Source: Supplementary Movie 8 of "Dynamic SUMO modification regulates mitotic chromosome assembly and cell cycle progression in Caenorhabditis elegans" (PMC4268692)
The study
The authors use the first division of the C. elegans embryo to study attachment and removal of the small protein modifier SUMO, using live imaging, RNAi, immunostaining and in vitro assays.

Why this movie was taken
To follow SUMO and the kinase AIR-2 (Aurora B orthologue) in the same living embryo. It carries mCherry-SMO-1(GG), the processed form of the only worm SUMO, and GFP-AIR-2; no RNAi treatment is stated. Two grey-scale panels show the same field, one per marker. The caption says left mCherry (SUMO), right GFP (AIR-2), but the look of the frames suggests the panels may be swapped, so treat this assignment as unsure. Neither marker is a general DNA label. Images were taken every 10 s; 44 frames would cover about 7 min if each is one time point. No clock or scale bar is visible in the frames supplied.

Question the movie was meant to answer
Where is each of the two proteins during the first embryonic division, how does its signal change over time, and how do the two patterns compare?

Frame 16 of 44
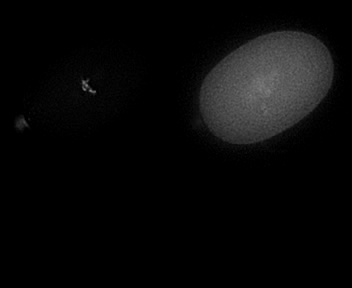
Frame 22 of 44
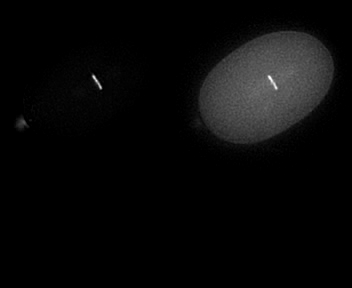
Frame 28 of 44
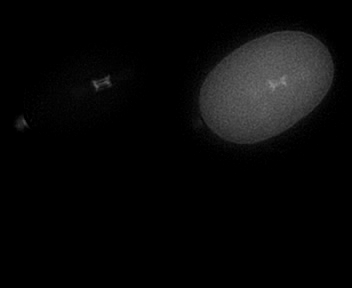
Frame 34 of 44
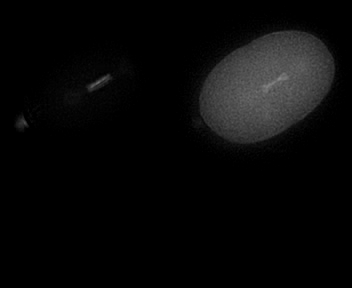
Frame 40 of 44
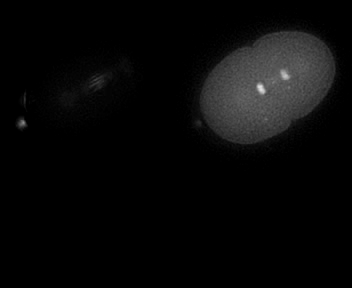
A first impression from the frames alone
SUMO stays on the chromosomes through the split, then drops within a few steps while AIR-2 relocates with little loss. Seen: SUMO is still strong on the thickened plate (frame 25) and on both bars of the H shape (frame 26), then is reduced to a dim bow-tie by frames 28-29. AIR-2 spreads into rails between the sets, and earlier notes found its total roughly constant. Inference: the trigger for SUMO removal comes after sister release, not with it, so a protease may be activated or recruited in anaphase, or SUMO-bearing proteins may leave the chromatin. If AIR-2 is a SUMO target, deconjugation could accompany its transfer to the central spindle, but overlap cannot show this.

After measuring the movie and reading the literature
SUMO leaves chromosomes just after sisters part
In three of three untreated worm embryos measured, the tag protein SUMO stays on the chromosomes for roughly the first 10-20 seconds of their separation and then partly disappears, while the kinase AIR-2 moves to the gap between them without being lost; the source paper already reports and plots this.

When a one-cell worm embryo separates its chromosomes, the plate carries both SUMO and the kinase AIR-2. The first reader saw SUMO survive the split and then drop while AIR-2 moved with little loss. This holds in the pixels, with limits, and it is already in the paper.

The nuclear-filling panel is SUMO, so the caption is swapped. In this one embryo SUMO summed above local background is level at the first thickened plate (frame 25: 0.94-1.02 of metaphase), 0.86-0.98 at the H shape, and 0.64-0.70 at frame 29; AIR-2 is then 1.05-1.10 (six fixed-disc measures). A shape-following mask keeps SUMO level through the H shape. So the delay after splitting is about 10-20 s at 10 s sampling, and loss by frame 29 is 24-41% across methods. Bleaching is excluded by flat cytoplasm. My plain-cytoplasm check was poor, so small differences should not be trusted.

The drop looks larger than it is. The brightest SUMO pixels fall to 28% of plate value, but AIR-2's fall to 37% with none lost. Spreading explains much of the dimming.

Two further wild-type embryos show level, then falling, SUMO on histone-marked DNA: 3 of 3 in all. AIR-2's total is kept in 2 of 2 wild-type embryos. In the one ulp-4(RNAi) SUMO movie, 71% remains per unit histone after 50 s, against 49-51%; unscaled, the contrast is weaker (51% against 41%), and focus appears to change at the split.

The mechanism is not seen in this movie. The paper's RNAi series, where only ulp-4 among four proteases delays loss, makes cutting by ULP-4 the best explanation, about 80%. An activation switch after sister release is untested: a balance of addition and removal, or departure of the ligase, would look the same. SUMO-bearing proteins leaving intact cannot be separated here. AIR-2 as substrate in embryos is unproven, and AIR-2 rails still form without full ULP-4.

Fig. 3b plots the finding: mean SUMO on DNA peaks about 10 s after anaphase onset and then falls. Fig. 4b agrees, Fig. 5c places the fall earlier, and the text cites this movie. Human Aurora B and worm oocytes give related results. Only the total beside the published mean is added. I score it as accurate, ordinary and published.

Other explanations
1. Spreading or focus alone. For: peaks of both channels fall nearly alike. Against: AIR-2 total kept while SUMO total falls in the same frames, in all six disc measures. About 5% as sole cause, though it explains much of what the eye sees.
2. Bleaching. Against: flat cytoplasm. Under 1%.
3. SUMO-bearing proteins leave chromatin intact. For: a SUMO fusion cannot tell this from cleavage. Against: ULP-4 dependence in the paper. About 8%.
4. Ligase leaves and ordinary protease activity wins, as proposed for oocyte meiosis with ULP-1 (PMC6138424). Untested here; compatible with ULP-4 doing the cutting. About 6% as a fully separate cause.
5. Total SUMO conserved (the first reader's refuting test). Cannot be run: the local loss is about 0.3% of the cytoplasmic signal (10,700 px x 67).

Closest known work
Nearest: PMC4268692 (source; opened), Figs 3b, 4b and 5c. Same construct, stage and claim. Left as new: only a background-corrected total beside the published mean.
PMC6138424 (passages opened): worm oocyte meiosis; SUMO stays on ring complexes after AIR-2 moves to microtubules; ULP-1 drives ring disassembly. Different division and protease.
PMC9913629 (passages opened): human Aurora B-SUMO proximity signal declines from anaphase while Aurora B relocates. Different organism and assay.
PMC6679583 (abstract opening only): SUMO and central-spindle proteins in oocyte anaphase.

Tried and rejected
Peak intensity as a measure of loss: falls for AIR-2 too. Panels as captioned: rejected. First claim of a secure 20 s plateau in the main movie: narrowed, since fixed discs show 2-14% loss by frame 26. Cytoplasm null discs: offsets too large to serve as a clean zero. Frame-26 axis fit in a check wrong (-7 degrees), replaced by a check. One background in a check also dipped at frame 26 (9932 to 8605). s7 frame 14 defocused. Automatic mask fails at frames 43-44. Sums after frame 36 include SUMO re-entering nuclei.

